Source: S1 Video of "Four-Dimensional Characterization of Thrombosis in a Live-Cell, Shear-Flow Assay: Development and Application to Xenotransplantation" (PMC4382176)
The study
The authors culture porcine aortic endothelial cells to confluence in fibronectin-coated microfluidic channels, perfuse them with whole blood under controlled shear flow, and image how labelled blood cells interact with the endothelium. They compare pig genotypes, blood sources and drug treatments.

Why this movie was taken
It shows a single channel of wild-type (Gal-expressing) endothelium, apparently the 14259 cell line, perfused with heparinized human blood and no added drug. Calcein-AM (shown in greyscale) labels platelets and leukocytes in the blood; the endothelium is not labelled. Blood flows at 5 dynes/cm2 and 37°C. The view is the most proximal field of the perfusion chamber (0.35 mm wide), at 100x magnification. Each exposure is 100 ms; streaks are treated as artefacts. One image every 30 s; the printed clock (min:s) runs from 00:00 to 49:00. Single panel, no scale bar in the frames shown.

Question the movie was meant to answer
Do labelled blood cells attach to or accumulate on this endothelium under flow and, if so, where, when and how much?

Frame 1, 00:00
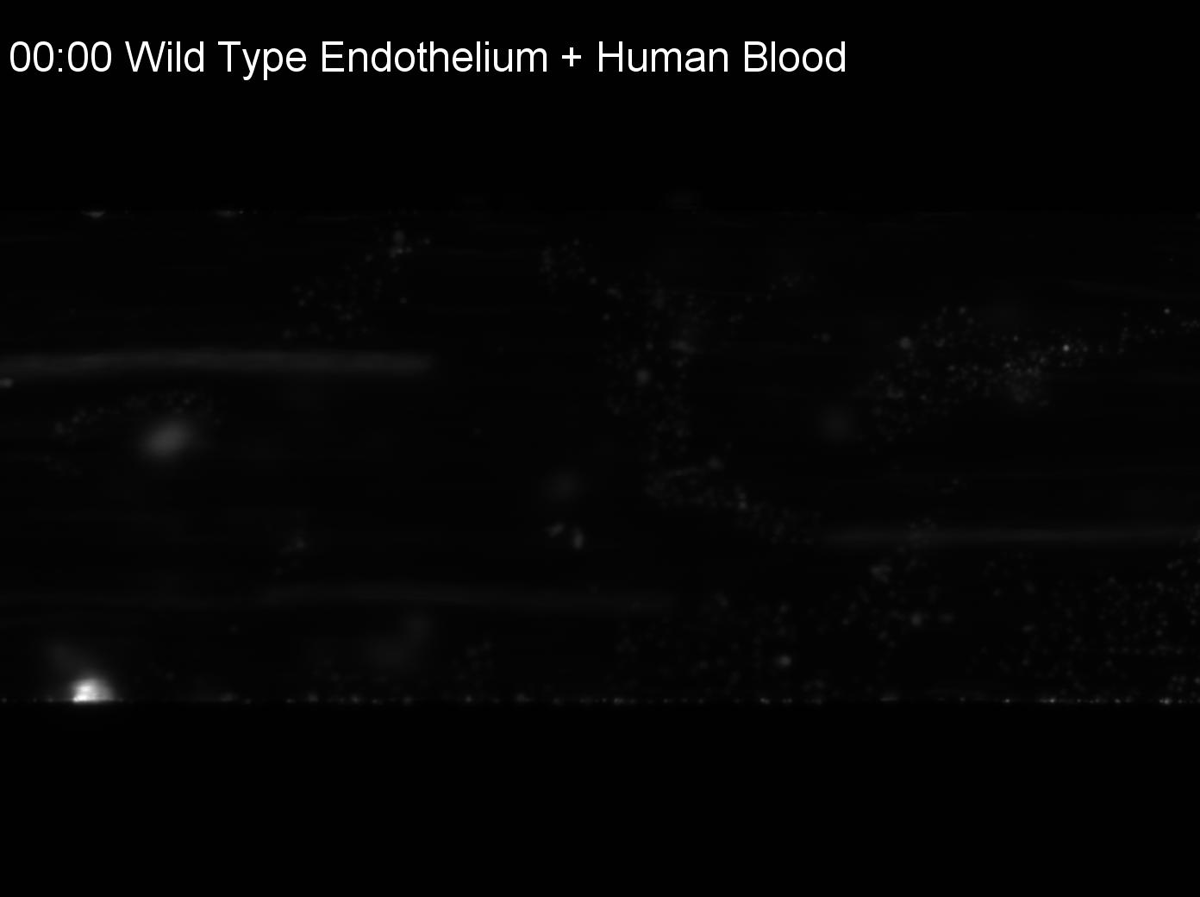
A living porcine endothelium lines this channel, unlabelled, while heparinized human blood flows across it. Healthy endothelium normally keeps platelets quiet by releasing nitric oxide and prostacyclin, degrading ADP and supporting thrombomodulin and heparan sulphate anticoagulation. This wild-type layer also displays Gal sugars, which in other work bind preformed human antibodies and trigger complement, activating the endothelial cells. Porcine von Willebrand factor can also engage human platelet GPIb without high shear: in other work human platelets stuck to cultured porcine but not human endothelial cells, and blocking von Willebrand factor abolished this (PMC13132372). Heparin restrains thrombin, so the experiment asks how far platelets and leukocytes will still attach at 5 dynes/cm2, a low, near-venous shear (compare PMC5137878).

Platelets appear to be on the surface already at clock zero: calcein-loaded, platelet-sized puncta sit sharply resolved in branching bands and patches, and in a row along one side wall, so contact with blood probably began before the clock did. Much of the surface between the bands remains nearly bare, so adhesion is selective. The bands are tens of micrometres wide, too broad for cell borders, so they may be activated or retracted cells or denuded matrix; the unlabelled endothelium cannot decide. A few larger, brighter bodies are probably leukocytes or small aggregates, some out of focus; whether they are attached needs later frames. The long streaks are labelled cells carried past during the exposure, not strands of thrombus.

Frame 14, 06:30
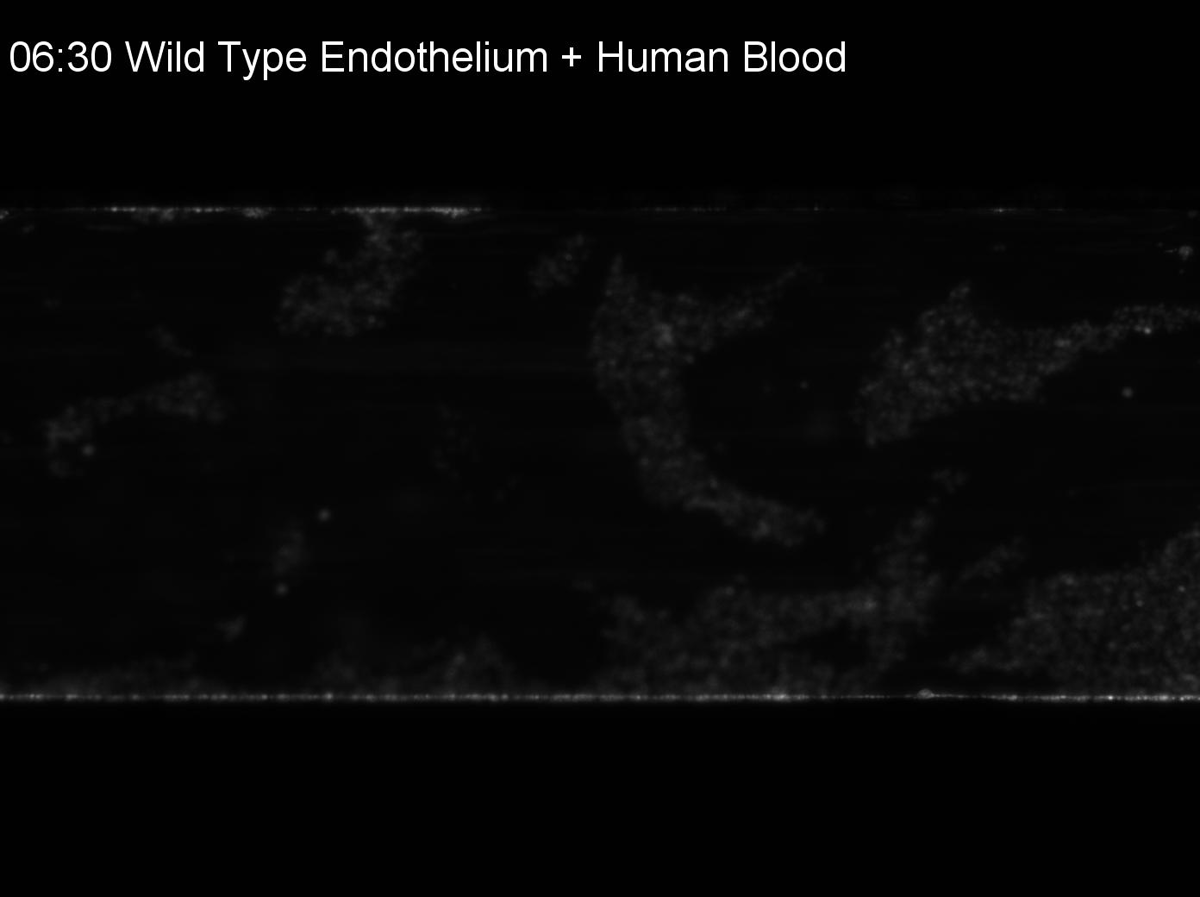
Platelets are filling in the patches where they first landed rather than spreading over the endothelium. The scattered puncta thicken into a nearly continuous carpet, mostly within the first four minutes, and then gain slowly. The outlines largely hold, and most of the surface between stays bare. Recruitment therefore seems to be set by the substrate: probably platelets catch through GPIb on von Willebrand factor and integrins on exposed matrix, and slow as sites fill. Secreted ADP and thromboxane may help but have not carried adhesion far beyond the edges.

Around 03:00 brighter clumps, probably small aggregates, sit on patch edges, but most are gone by 04:30, suggesting weak platelet–platelet bonds under flow.

The larger bodies behave like slowly rolling cells. The bright one at the side wall slides about 35 µm along it in the first 30 s and has left the view by 01:00. A blurred body near mid-channel moves about 65 µm, then 35 µm, in successive 30 s intervals and stops by about 01:30, staying there to at least 04:30. Both go the same way, which sets the downstream direction, and both move over a thousand times slower than the streaking cells, so they were held to a surface by short-lived bonds. They are probably leukocytes or small aggregates; the blurred one may be above this endothelium, even on the opposite wall.

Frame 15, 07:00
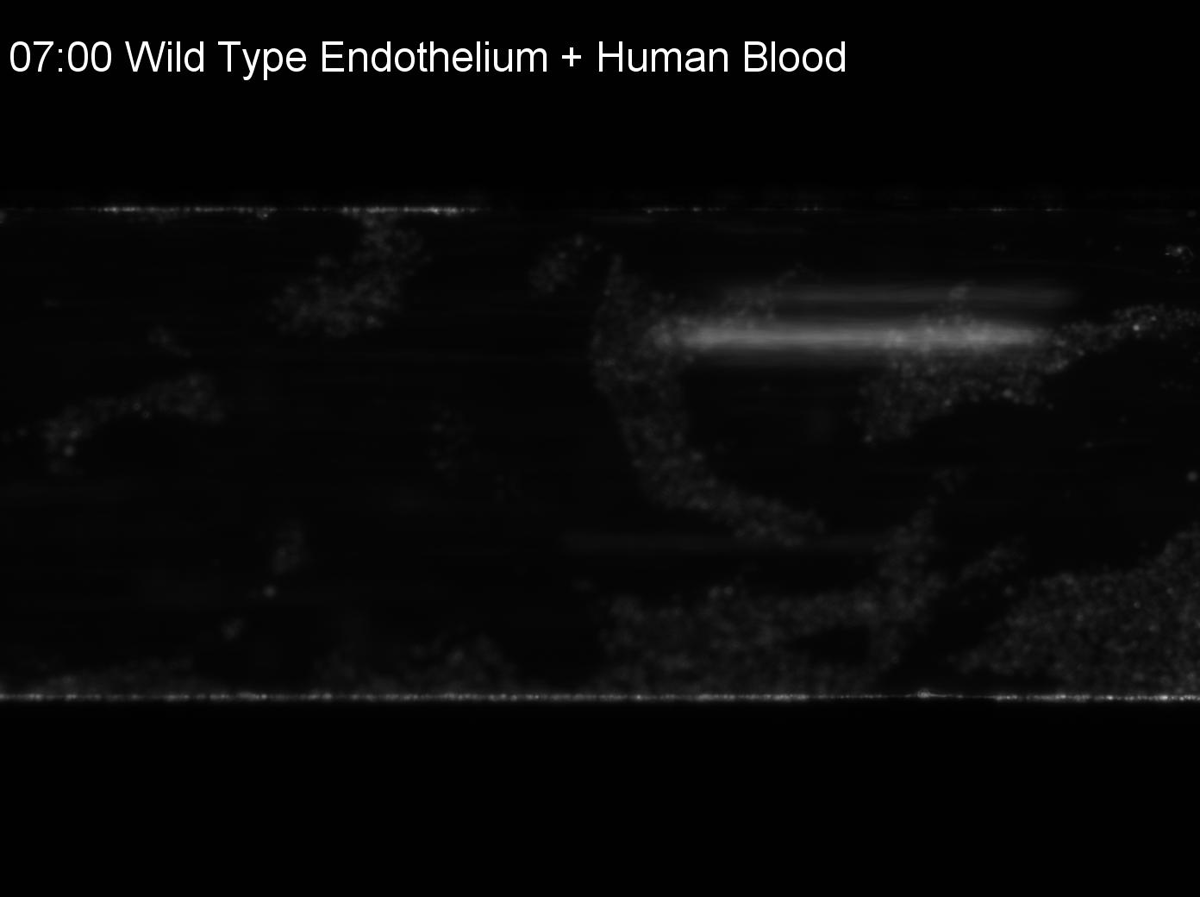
The platelet carpet is essentially unchanged over these 30 s. The patches keep their outlines and the surface between them stays bare, which fits recruitment having slowed once the adhesive sites filled.

The bright band crossing two patches is not new thrombus. It is probably a leukocyte or small platelet aggregate carried past during the exposure, since it runs straight along the flow while the platelets beneath it stay where they were. A smear roughly 0.3 mm long in 100 ms implies about 3 mm/s, a speed plausible for a body well up in the stream rather than rolling on the endothelium. Its origin is unknown: it could come straight from the blood or be a clump shed upstream, and no patch in view has visibly lost a piece.

One isolated bright body on otherwise bare surface seems to have gone, consistent with a weak hold outside the patches.

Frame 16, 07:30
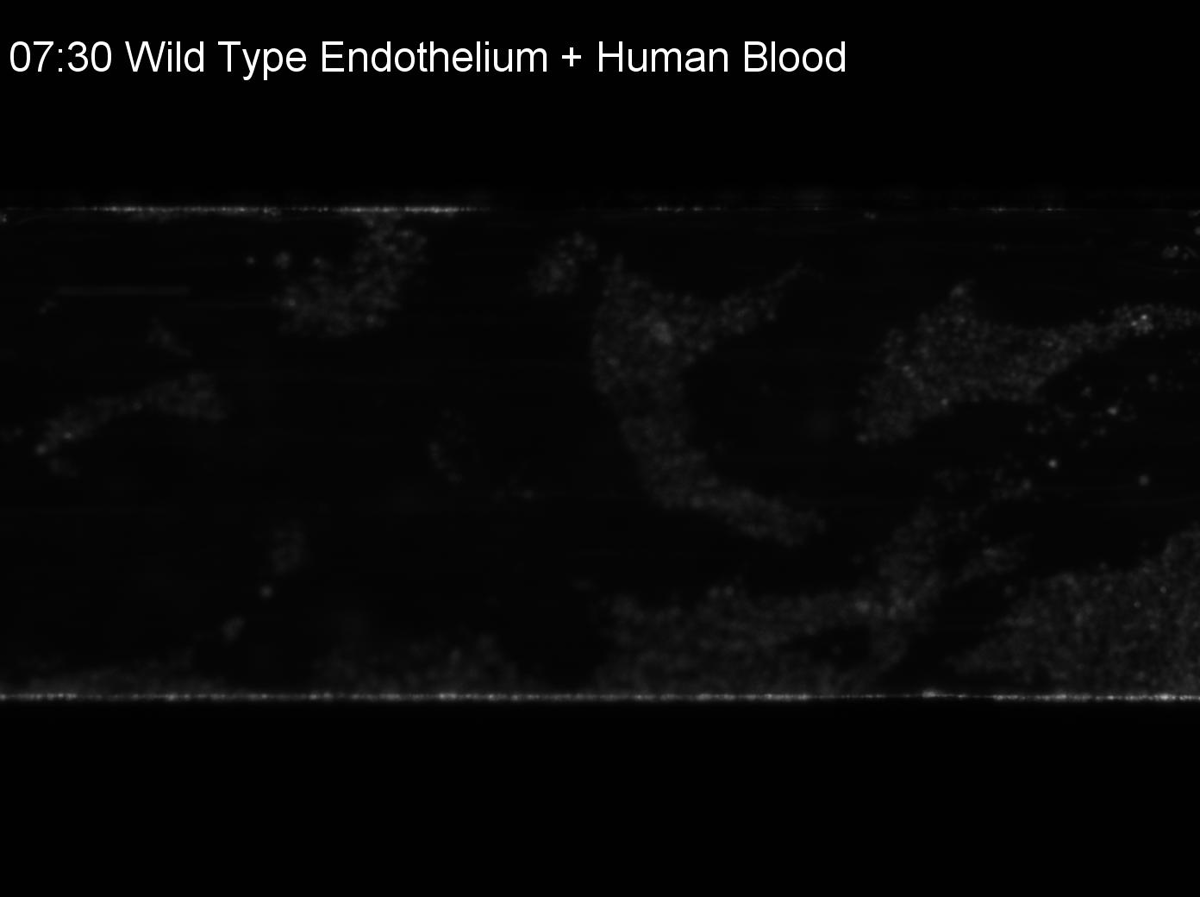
Dozens of platelets have landed within 30 s along a sparse lane between two patches toward the upstream end, while the older carpet holds. Resolvable puncta in the lane rise from about 13 to 34, most of them faint and platelet-sized, with a few brighter ones among them. Nearby bare surface gains almost none, so neither sharper focus nor a general shower of platelets explains it well. Because the platelets trace a strip with definite edges all at once, this strip has probably just become adhesive, perhaps where endothelial cells pulled back from matrix or released von Willebrand factor; the unlabelled endothelium cannot show which.

A larger body beside the lane, about 6 µm wide and several times brighter than a platelet, has moved about 35 µm downstream in the same 30 s. It is probably a leukocyte or small aggregate rolling on short-lived bonds rather than a firm arrival.

The patches under the passing band are intact now that it has gone, confirming that it left no visible deposit and tore nothing away. A bright clump remains on the central patch where the band began, but it may already have been there, so I would not count it as new growth.

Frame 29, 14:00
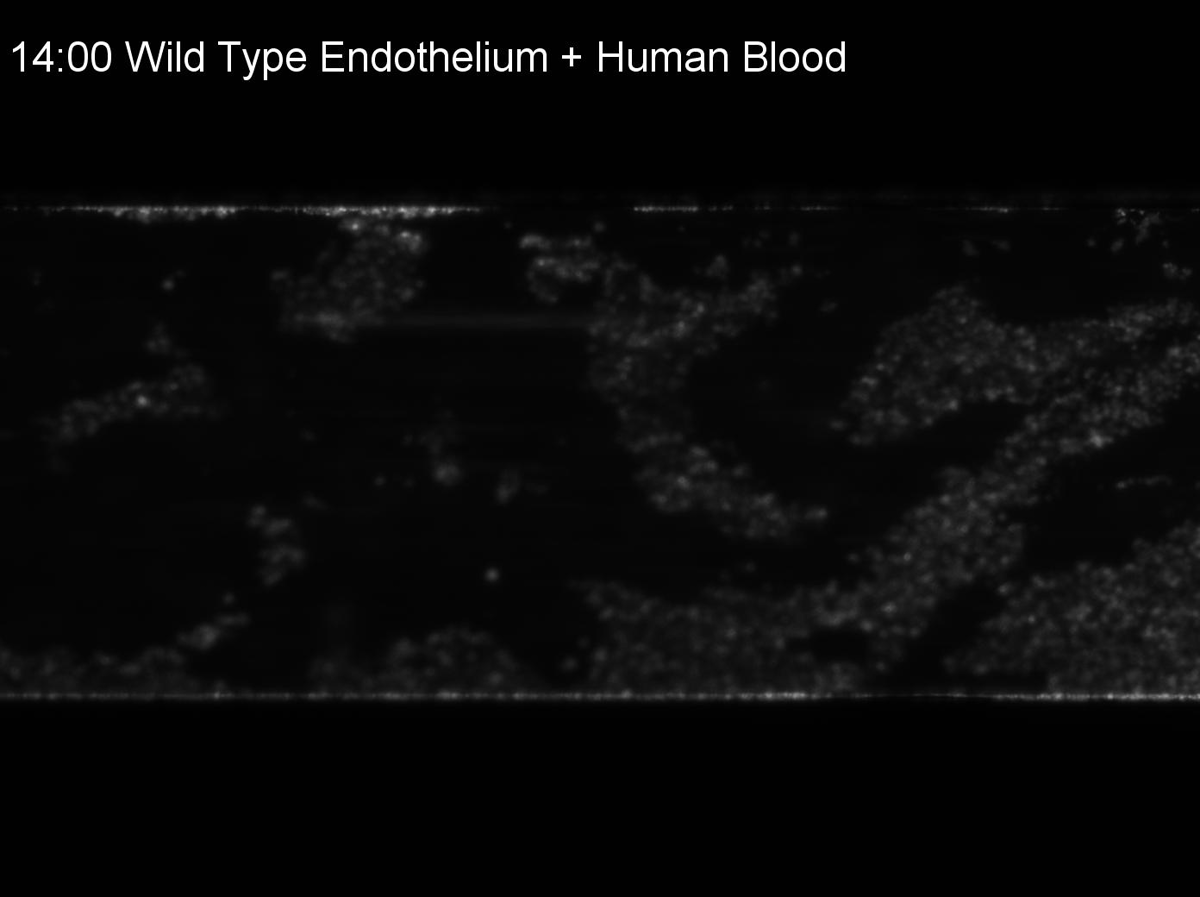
Platelets have colonised the sparse lane between the two patches, turning it into a dense, broad band that joins the patch along the side wall. The burst of landings at 07:30 was therefore the start of infilling. Single platelets dotted the whole lane by about 08:00, after which the number of resolvable puncta levelled near 50 while crowding and brightness rose, first at the side-wall end; the lane's signal roughly doubles from 08:00 to 14:00.

This corrects my view that recruitment had simply saturated a fixed set of sites. The lane may be newly exposed matrix where endothelial cells are retracting, or a weakly adhesive strip where von Willebrand factor and released ADP gradually recruit more platelets. The abrupt seeding favours new exposure, but the unlabelled endothelium cannot separate these.

Older patches largely keep their outlines but look brighter and coarser, perhaps from early aggregation, though focus could contribute. By 12:00 a short row of puncta has attached on bare surface and remains. An isolated bright body also appears there at 12:00, but it is not fixed: it creeps about 20 µm downstream by 14:00, near 10 µm/min. At about 7 µm wide and much brighter than one platelet, it is probably a leukocyte or small aggregate rolling slowly. Much of the surface still resists firm adhesion.

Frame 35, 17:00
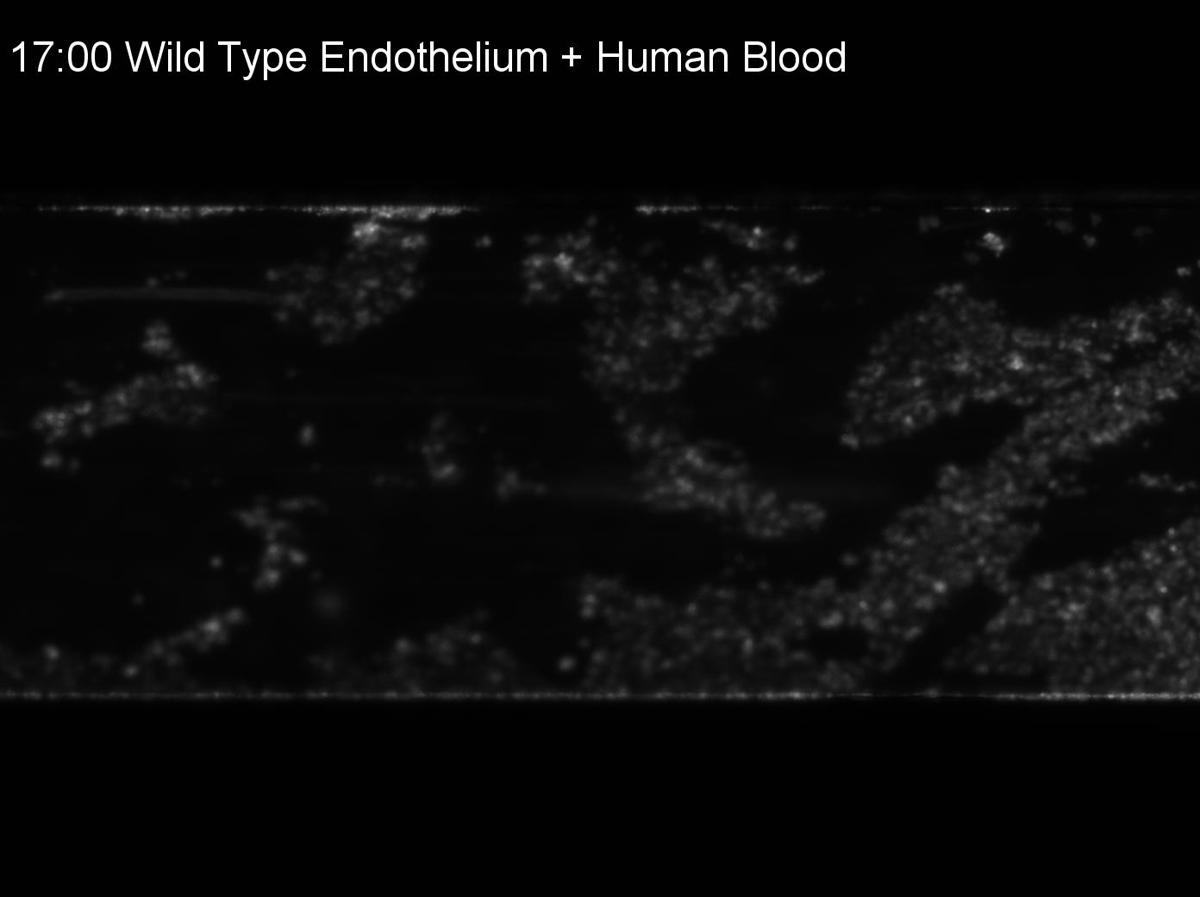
The platelets are now consolidating their deposits more than claiming new surface. The large patches and the filled lane keep nearly the same outlines, while growth is concentrated at small footholds. The two little clusters toward the downstream end gain platelets, one extending a short side arm around 15:30, and a faint spot on the bare surface between them becomes a firm bright punctum by 15:30 and stays. A faint blurred body beside the two-armed cluster, present at 14:00, brightens about threefold, probably an aggregate growing above the carpet.

Platelets within the patches look increasingly gathered into brighter clumps separated by dimmer gaps, most clearly where a patch meets the side wall and along the central patch, whose waist now looks sparse. Probably activated platelets are binding one another through fibrinogen-bridged αIIbβ3 and pulling together, though sharper focus could exaggerate this.

Outside the patches, attachment remains reversible. Clumps near the side wall come and go. The isolated body keeps rolling: it moves about 70 µm downstream between 14:00 and 16:00, speeding up from about 10 to roughly 50 µm/min, and is gone by 16:30. Its faster stretch crosses bare surface, consistent with few adhesive sites there. Most of the bare surface still resists adhesion.

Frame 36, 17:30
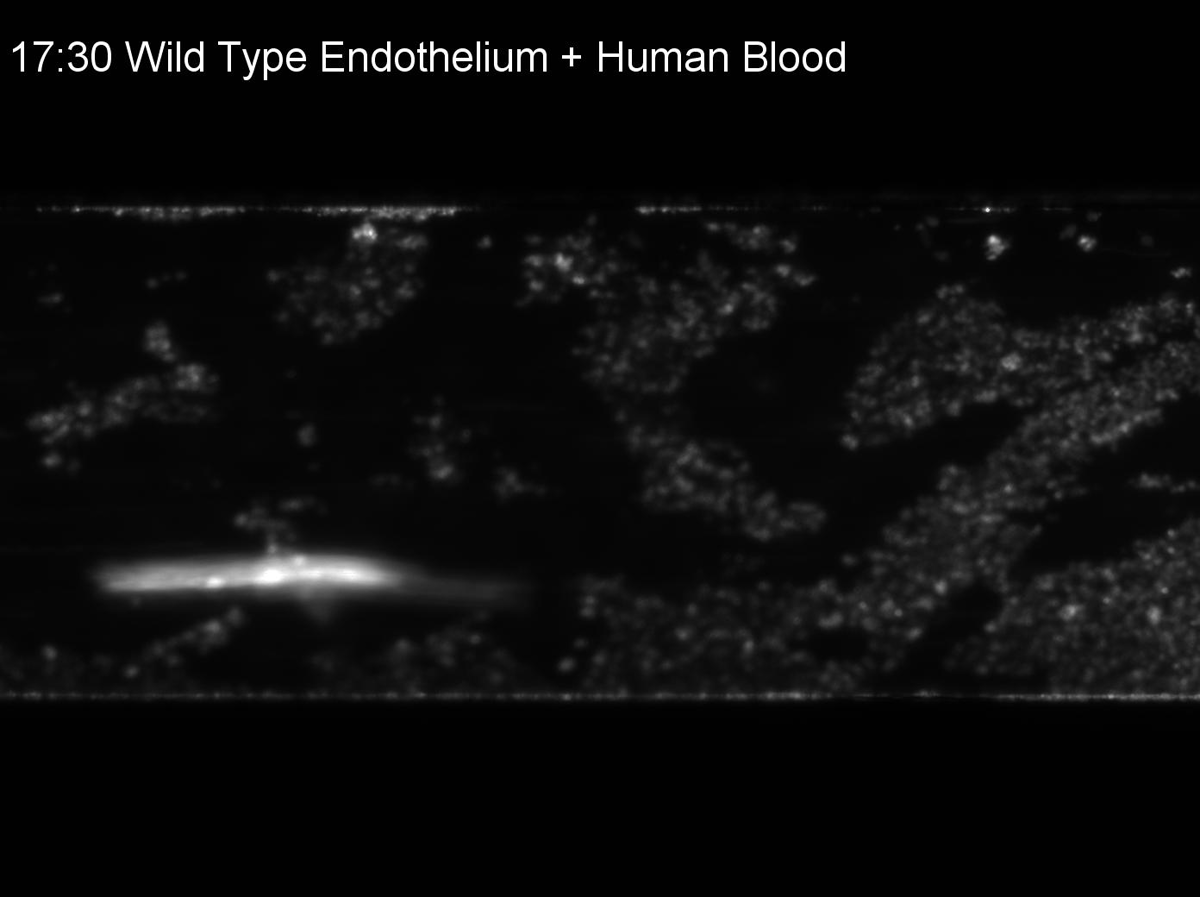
The attached platelets have barely rearranged in these 30 s; the new feature is a bright labelled body swept over the small two-armed platelet cluster near the side wall. Its smear runs along the flow for about 0.2 to 0.3 mm in 100 ms, or 2 to 3 mm/s, so it was in free flow rather than rolling or attached. At roughly 20 µm wide and far brighter than a single platelet, it is probably a sizeable platelet aggregate, or leukocytes clumped with platelets, although defocus would widen it. It could be shed thrombus, but no deposit in view has lost a comparable piece.

The cluster's platelets still show through the smear in their former places, as does the blurred body beside them, so that body is probably tethered. The fainter streak seen at 17:00 left no deposit. Small footholds, including the isolated one between clusters, held, consistent with slow consolidation.

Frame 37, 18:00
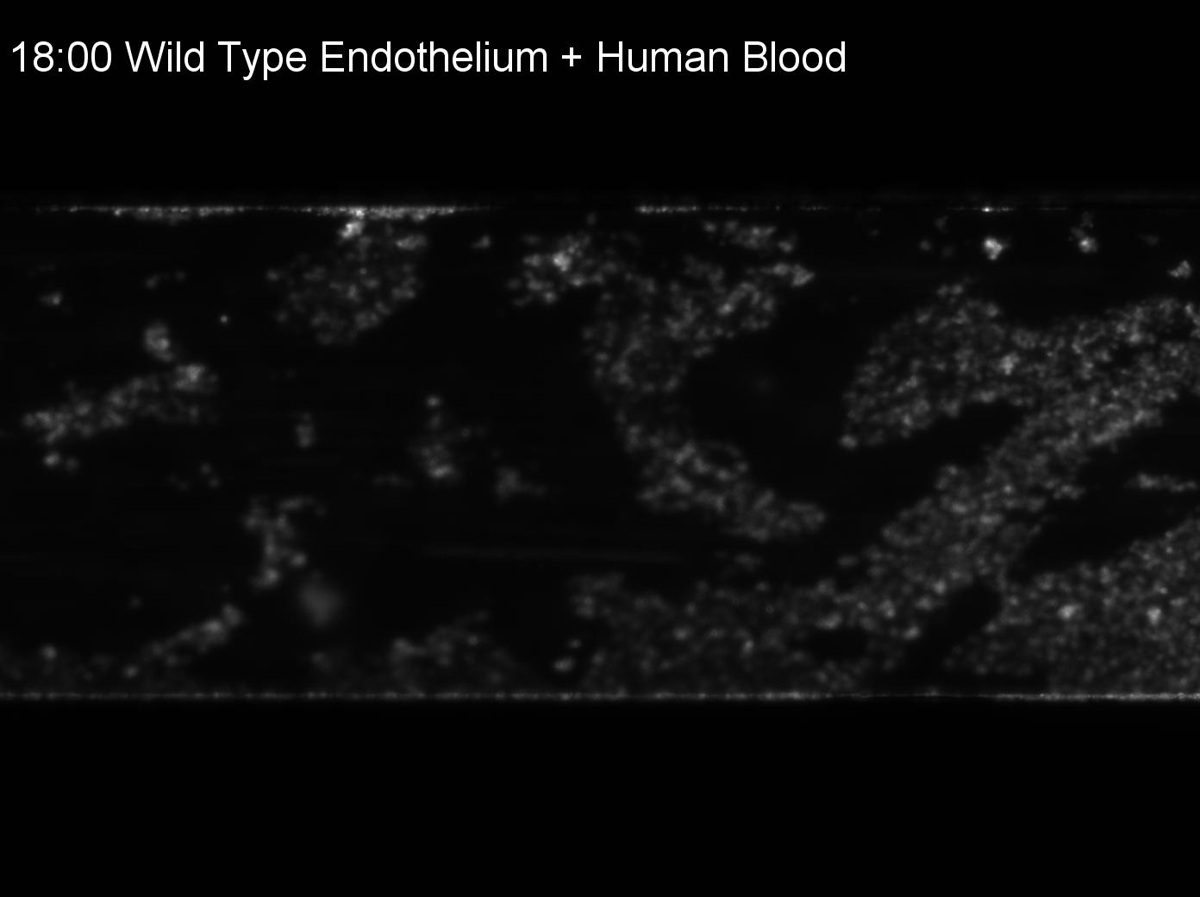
The platelet deposit withstood the large body's passage. With the smear gone, the small two-armed cluster keeps the same platelets in the same places, and nothing of the smear's size remains beside it. One bright punctum that lay within the smear, beside the cluster, is missing; it may have been a loosely held platelet or part of the passing body. The blurred body next to the cluster is still there, only about 7 µm downstream of its place at 17:00 and about twice as bright, so it is tethered and probably growing. Its softness suggests that it stands above the platelet layer, perhaps as a leukocyte or small aggregate.

Elsewhere, platelets are still arriving singly. A sharp, platelet-sized punctum has appeared on bare surface near one small cluster, while the isolated foothold between clusters looks longer and the tip of its neighbour brighter, probably by a platelet or so each. Given how often such arrivals have left, I would call these provisional. The large patches keep their outlines, so slow consolidation continues, and the faint new streak is only another cell in transit.

